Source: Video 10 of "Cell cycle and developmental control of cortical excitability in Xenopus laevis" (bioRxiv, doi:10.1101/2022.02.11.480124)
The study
The authors film the cell cortex of Xenopus laevis (frog) oocytes, activated eggs and early embryos with fluorescent probes, and measure travelling waves of filamentous actin (cortical excitability) at different cell cycle states, developmental stages and cell sizes.

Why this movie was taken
It places two cells of very different size side by side. Left column: a stage 6 embryo. Right column: an activated oocyte, matured with progesterone and then activated with the calcium ionophore ionomycin; such cells go through cell cycles but do not divide. Top row: GFP-UtrCH, a probe for F-actin. Bottom row: mCh-EMTB, a probe for microtubules, used by the authors to judge cell cycle state. All panels are grayscale, brighter meaning more probe; confocal images are maximum intensity projections taken with a 60X objective. The printed clock is min:sec and runs from 00:00 to 24:55, about 5 s per frame over 300 frames. Scale bar 50 µm.

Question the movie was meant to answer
How do cortical F-actin and microtubules behave over time in each of the two cells, and how do the two cells compare?

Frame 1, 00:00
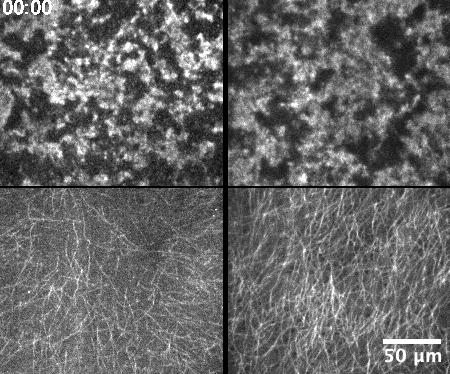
Each cell's cortex, the thin actin-rich layer under the plasma membrane, is an excitable medium. In related frog and starfish work, active Rho amplifies itself through Ect2, and the F-actin it assembles then helps shut Rho off, so actin assembly can travel as waves followed by a refractory trough. The cell cycle, through Cdk1, tunes this excitability and also remodels the microtubules. The movie asks how the two systems change together in a small blastomere of a roughly 32-cell embryo and in an undivided activated oocyte, about a millimetre across, that cycles without cleaving.

Both cortices now hold patchy F-actin. UtrCH marks small, compact clusters a few micrometres across in the embryo, while the oocyte has broader, more diffuse patches separated by actin-poor gaps of roughly 10–30 µm. These could be wave crests and troughs, but a still frame cannot show travel. Both cells also keep long cortical microtubules: EMTB shows a sparser network with varied orientations in the embryo and a dense, roughly aligned array in the oocyte. Such arrays suggest an interphase-like, low-Cdk1 state in both, though only their later disassembly or regrowth can place either cell in its cycle. Probe brightness may differ between cells, so pattern is the safer comparison.

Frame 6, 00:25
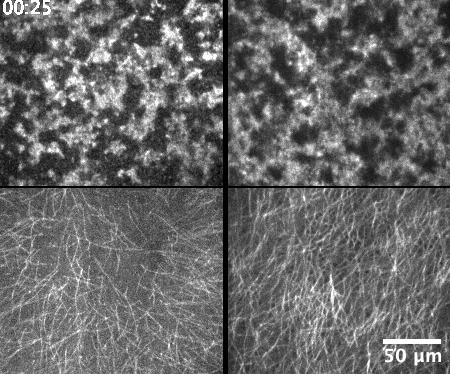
Both cortices are building and dismantling F-actin within tens of seconds, as expected of an excitable cortex. In the oocyte, UtrCH fills in much of the large actin-poor gap and closes smaller ones, while new gaps open where F-actin had been dense. The most prominent EMTB-marked bundles stay almost in place, so the cortex is not simply drifting. Local assembly and disassembly explain the actin change better than bulk sliding does.

The embryo's clusters also rearrange, and several now join into broader patches, so the size difference from the oocyte is less clear-cut than it first looked. Neither cell shows a long, coherent front. The activity is probably many short-lived, poorly coordinated waves, with inhibition following each burst of actin assembly, but Rho is not imaged here.

Individual microtubules shift or change length while both networks persist, fanning out in the embryo and staying dense and aligned in the oocyte. Neither cell shows mitotic-type disassembly, which still fits interphase.

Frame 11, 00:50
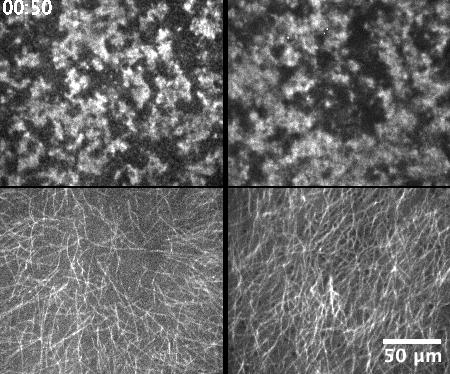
The oocyte's cortex is now coordinating actin loss over a larger area. Between about 00:35 and 00:50, F-actin thins across the middle of the field until separate gaps join into an irregular actin-poor zone roughly 100 µm long. Just beside it, F-actin assembles into a broad band that fills most of the earlier gaps within about 15 s. Neighbouring patches probably fired at similar times and so became refractory together, with the band being cortex that had already recovered. Microtubules stay sharp and in place beneath the dark zone, so neither focus loss nor cortical drift explains it. The zone's edges are ragged, and no clean front sweeps across it.

The embryo's clusters also form, merge and vanish, but its gaps stay small and scattered, without comparable pooling. The oocyte's coarser actin pattern is therefore clear again, though one episode cannot tie it to cell size. Both microtubule networks persist with only local rearrangement, so cell cycle state need not have changed.

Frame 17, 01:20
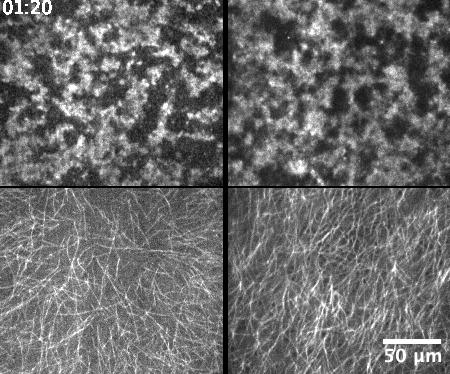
The oocyte's cortex is recovering from its large actin-poor episode. From about 01:00, F-actin reassembles across the former dark zone, first splitting it into separate holes roughly 10–20 µm wide. Meanwhile, the neighbouring actin-rich band breaks up and new gaps open elsewhere. This exchange within 20–30 s supports a transient refractory patch over permanent loss of actin-assembling capacity.

The embryo now pools its gaps too, so my last note's contrast between the cells was too strong. In one region, broad F-actin patches thin from their edges into narrow strips up to about 40 µm long, while flanking actin-poor areas enlarge. The strips then stay nearly in place through 01:20. Opposing waves may be closing on the last excitable cortex, but disassembly from patch edges would look similar.

EMTB shows one prominent oocyte bundle loosening, but both networks persist, so neither cell shows a clear cell cycle transition.

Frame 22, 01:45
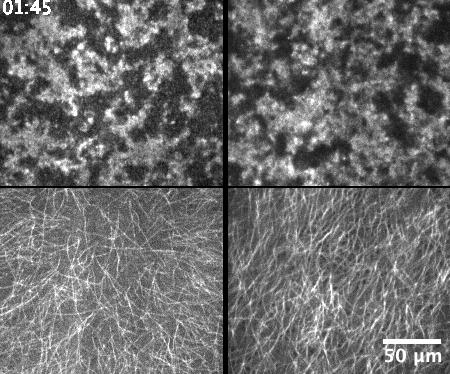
The embryo is now dismantling the narrow F-actin strips left by its shrinking patches. UtrCH shows the main strip breaking into beads by about 01:35–01:40 and almost vanishing by 01:45, without moving sideways. Local disassembly explains this end stage better than continued travel of a wave, although opposing waves could still have met there earlier. Meanwhile, F-actin reassembles as a fine, diffuse sheet across much of the actin-poor cortex just below, while the cortex beside the strip stays depleted. Neighbouring areas are therefore at different phases, and recovery is probably set locally.

The oocyte's cortex also keeps exchanging states: the paired holes near mid-field at 01:20 fill in, while between about 01:30 and 01:45 F-actin is lost from another area, opening an irregular gap roughly 40–50 µm long. Its gaps again pool, but so do the embryo's.

EMTB shows both microtubule networks intact, so this actin turnover needs no change in cell cycle state.

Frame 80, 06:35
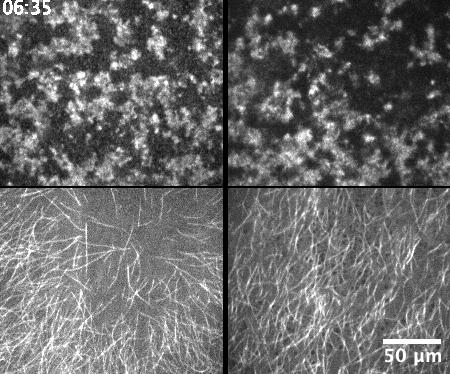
Both cells now appear to be leaving the interphase-like state. Until then, any given spot of embryo cortex had rebuilt its F-actin about every 115 s, a regular local cycle even though spots more than about 15 µm apart were not synchronised. The oocyte's returns, at roughly 80–90 s, were less regular. The embryo's cortical microtubules also grew denser and longer until about 05:45, as expected of advancing interphase. EMTB-marked filaments then thin over a central region, and by 06:35 this has become a nearly bare zone roughly 80–100 µm across, with a few microtubules still crossing it and a dense network around it. UtrCH stays clustered over the same cortex, so focus loss is unlikely and F-actin turnover continues without dense microtubules.

The oocyte instead clears F-actin directionally. Loss starts at one edge of the field by about 05:40 and spreads inward roughly 90 µm within a minute, leaving scattered clusters, while cortex farther away stays patchy. Its microtubules have only begun to thin and remain aligned. This is broader and more directional than the 00:50 episode.

Rising Cdk1 activity probably underlies both changes. In frog egg extracts, mitotic entry spreads as a front of microtubule loss at about 54 µm/min (PMC7755385), the same order of speed as the oocyte's actin front. Another refractory episode remains possible unless F-actin fails to recover.

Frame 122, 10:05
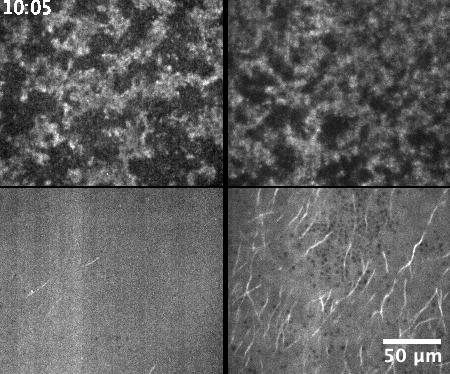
The embryo has now dismantled nearly all its cortical microtubules, strengthening the case for mitotic entry. By 08:20 the bare zone covers well over half the field; the network on one side then thins to a few isolated filaments by 09:40–10:05. Rising Cdk1, which dismantles interphase microtubules in frog egg extracts (PMC7755385), probably drives this. F-actin declines with it: from about 07:00 UtrCH falls by roughly 15%, earlier where microtubules were lost earlier, and gaps widen, one of them to about 50 µm at 08:20 before it refills by 09:25. Waves still return locally about every 110 s without the network, but their height has dropped by about a fifth by 10:05.

The oocyte shows a stronger version of this sequence. Its clearing crosses the rest of the field by about 07:20 and F-actin is sparsest near 08:00. Reassembly then starts where loss began, by about 07:45, and reaches the opposite side by about 09:00, as a finer, lower-contrast meshwork with larger gaps still open on that side at 10:05. Its microtubules thin in roughly the same order, but many aligned filaments remain.

The clearing was therefore reversible, but far outlasted the earlier 20–30 s refractory episodes. Loss and recovery moving the same way suggest a shift in cell cycle state spreading across the cortex, though the remaining microtubules leave its exact phase uncertain.

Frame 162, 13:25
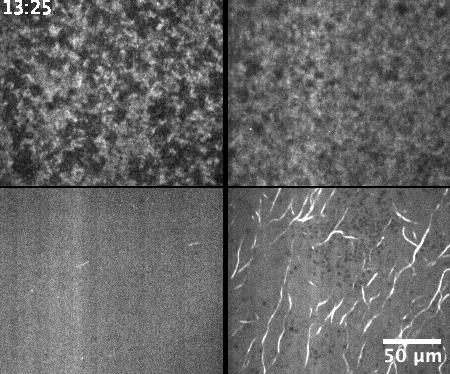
Both cortices are damping their excitability, the oocyte's far more. By 11:40, F-actin has filled the oocyte's large gaps as a fine, nearly even sheet; from about 12:20 to 13:25 only small, shallow gaps return, mostly under 15 µm, and F-actin at a given spot swings only about a third as much as in the first minutes. The reassembly at 10:05 therefore looks less like recovery of the earlier waves than passage into a quieter state. In the embryo the swing falls by a little over a third and broad patches break into finer clusters by 13:25, yet F-actin still returns locally about every 100 s. High Cdk1 probably damps both cells, although weaker inhibition after each actin burst could also even out the oocyte's pattern.

Many of the oocyte's fine microtubules disappear, and its array is sparsest at about 11:40–12:10. The remaining bundles may be stable survivors joining together and collecting freed EMTB, itself a possible stabiliser. By 13:25, thick, curved filaments have brightened and lengthened, so regrowth may already have begun.

The embryo stays almost free of cortical microtubules, which fits continued mitosis, so its waves need no dense cortical microtubule array. Two short filaments at 13:10–13:25 could be early regrowth, but are too few to show mitotic exit.

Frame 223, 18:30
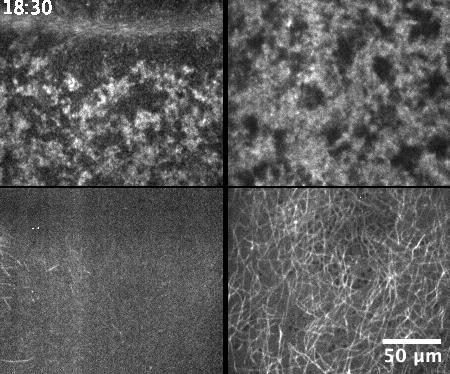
Both cells appear to be leaving mitosis, and microtubules return first. From about 14:20, EMTB shows many short, scattered microtubules over one part of the embryo's cortex; their front spreads roughly 95 µm in a minute and covers the opposite side from about 15:25, the same order in which the array was lost. These are probably the outer ends of post-mitotic asters reaching the surface as Cdk1 falls, since frog asters are networks of short microtubules that grow out to the cortex (PMC7759381), but local nucleation would look similar. The filaments behind the front lengthen, then thin again after about 16:00 until few remain at 18:30; cortex curving out of focus could contribute.

The embryo then assembles what looks like a cleavage furrow. UtrCH shows waves giving way to a smooth F-actin band by about 16:20, which narrows into aligned fibres by 18:30 beside a wave-poor strip about 25 µm wide. A dividing embryo elsewhere in this study builds the same band and wave-poor flank. Furrow Rho, probably directed by the spindle, may be concentrating actin assembly there while flanking cortex is inhibited. An older cell border pulled into view is less likely, because waves filled this cortex before. Farther away, waves continue.

The oocyte rebuilds without dividing. Its thick filaments multiply from about 14:00, then give way to a dense, finer network by 18:30. F-actin gaps, still small at 16:45, enlarge to roughly 20–35 µm from about 17:00. Strong excitability thus returns about two minutes after microtubule regrowth gets under way, supporting the view that the quiet sheet was a cell cycle state, probably relieved by falling Cdk1.

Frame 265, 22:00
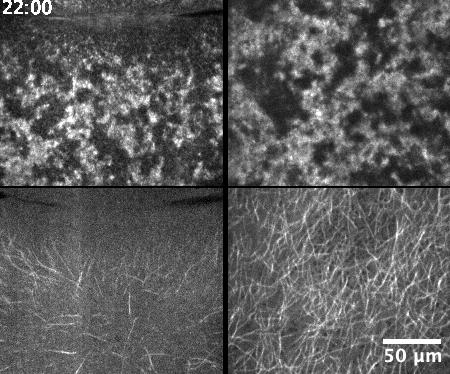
The embryo is probably ingressing its furrow while returning to interphase, and the oocyte has now regained strong excitability without dividing. In the embryo, dark clefts open along the line of the F-actin band, one from about 19:40 and its counterpart at the other end from about 20:15. Both lengthen toward each other by 22:00, while the band fades. This fits surfaces folding inward and separating, so it strengthens the furrow reading, though an older cell border is not fully excluded. EMTB shows microtubules regrowing, sparse and splayed, across the flank but not next to the cleft, where lingering destabilisation or cortex curving out of focus could explain their absence. Fine F-actin puncta spread into the formerly wave-poor strip, so inhibition there may be easing. Farther away the waves regain most of their early strength.

In the oocyte, F-actin gaps deepen and join into zones up to about 75 µm long, much like the first frames. One gap at 20:40 becomes a roughly 30 µm actin-rich patch by 21:10, so actin-poor cortex is not permanently disabled. Dense microtubules persist, supporting a low-Cdk1 state that permits strong waves.

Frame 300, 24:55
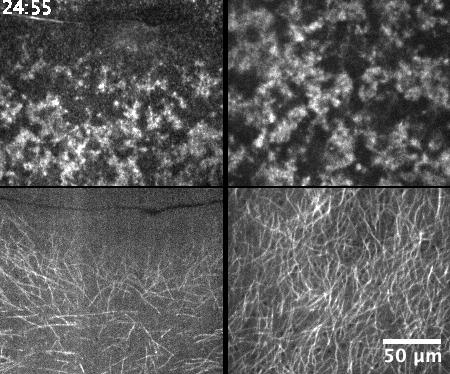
The embryo is probably completing its furrow across the field, while both cells now look interphase-like. The separate clefts lengthen, join by about 24:05, and narrow into one thin, continuous boundary as the two surfaces presumably press together; F-actin lines short stretches of it as a thin, straight edge. EMTB shows the embryo's microtubules becoming denser and lengthening toward the boundary, supporting return to interphase, but a strip beside it stays largely bare. F-actin clusters remain sparse there too, out to roughly 35–40 µm from the boundary, so my suggestion that inhibition was easing is not borne out. A smooth F-actin patch swells there from about 23:35 and is fading by 24:55; it could be deeper furrow actin out of focus.

In the oocyte, one region is depleted of F-actin at 23:25, refills by about 24:15 and is largely depleted again by 24:55, while dense microtubules persist. This roughly 90 s return supports repeated excitation and refractoriness, and matches the rhythm of its first minutes. Both cells thus regain microtubules with vigorous waves, but the oocyte's patches and gaps are coarser, and only the embryo forms a boundary. Two cells cannot isolate size as the cause.

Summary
The cortex in both cells is an excitable layer: F-actin assembles, disassembles, passes through a refractory phase and reassembles, while the cell cycle, probably through Cdk1, adjusts this activity and the microtubules. Until about 05:40 both cells look interphase-like. F-actin returns to a given spot about every 115 s in the embryo and, less regularly, every 80–90 s in the oocyte, above a microtubule network that grows denser in the embryo.

The embryo then dismantles its cortical microtubules (05:45–10:05). Its F-actin thins slightly and its waves weaken by over a third, but keep a period near 100 s. Short microtubules sweep back across the cortex (14:20–15:40) and thin again. A probable cleavage furrow assembles from about 16:20 and opens clefts from about 19:40 that join by 24:05. Microtubules regrow lastingly by 22:00–24:55, except beside the new boundary.

The oocyte loses F-actin directionally from about 05:40, is sparsest near 08:00, refills in the same direction as a fine sheet, stays nearly even until about 16:00, then resumes strengthening waves. Its microtubules thin but never vanish, are sparsest near 12:00 and form a dense network by 18:30. It does not divide. Each cell appears to pass through one mitosis-like episode.

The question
The movie answers partly. Both cells follow the same order: patchy F-actin with abundant microtubules, then thinner F-actin with wider gaps as microtubules are lost, then damped F-actin when microtubules are scarcest, then microtubule return followed by stronger waves. They differ in degree. The embryo loses microtubules almost completely (10:05, 13:25), the oocyte partially. The oocyte's waves fall to about a third of their early strength and lose their rhythm; the embryo's fall by a little over a third and stay periodic. Only the embryo builds a boundary, beside which clusters become sparse (18:30, 24:55). The oocyte's patches are coarser, but only modestly. One cell of each type, covering about one cycle, cannot separate size from stage, preparation or probe level, and neither Rho nor Cdk1 was imaged.

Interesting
1. The oocyte's cortex clears and then refills in the same direction, the clearing front moving roughly 65–85 µm/min. Mitotic entry spreads through frog egg extract at about 54 µm/min (PMC7755385), so this could be a mitotic wave crossing the cell. A whole cell filmed in this study also passes through smooth phases every 33–35 min that reach different regions minutes apart. The sequence is clear, the cause uncertain. Imaging active Rho with a Cdk1 reporter, plus Cdk1 inhibition, would test it.

2. The embryo's waves weaken in mitosis while their rhythm survives without cortical microtubules; the oocyte's flatten although bundles survive. Wave strength and timing may be set separately, and microtubule loss alone probably does not set excitability. Confidence is moderate, since the phases may not match. Nocodazole in interphase, and Rho and Ect2 imaging in phase-matched cells, would test this; varying cell size at one stage would test size.

3. Short microtubules sweep across the embryo's cortex about a minute or two before the F-actin band appears. Asters reaching the surface could carry the furrow signal, which might then suppress both clusters and microtubules in the strip that stays bare to 24:55. Confidence is low, because the cortex may curve out of focus. Deeper z-stacks with plus-end and membrane markers, and local Rho inhibition, would test it.

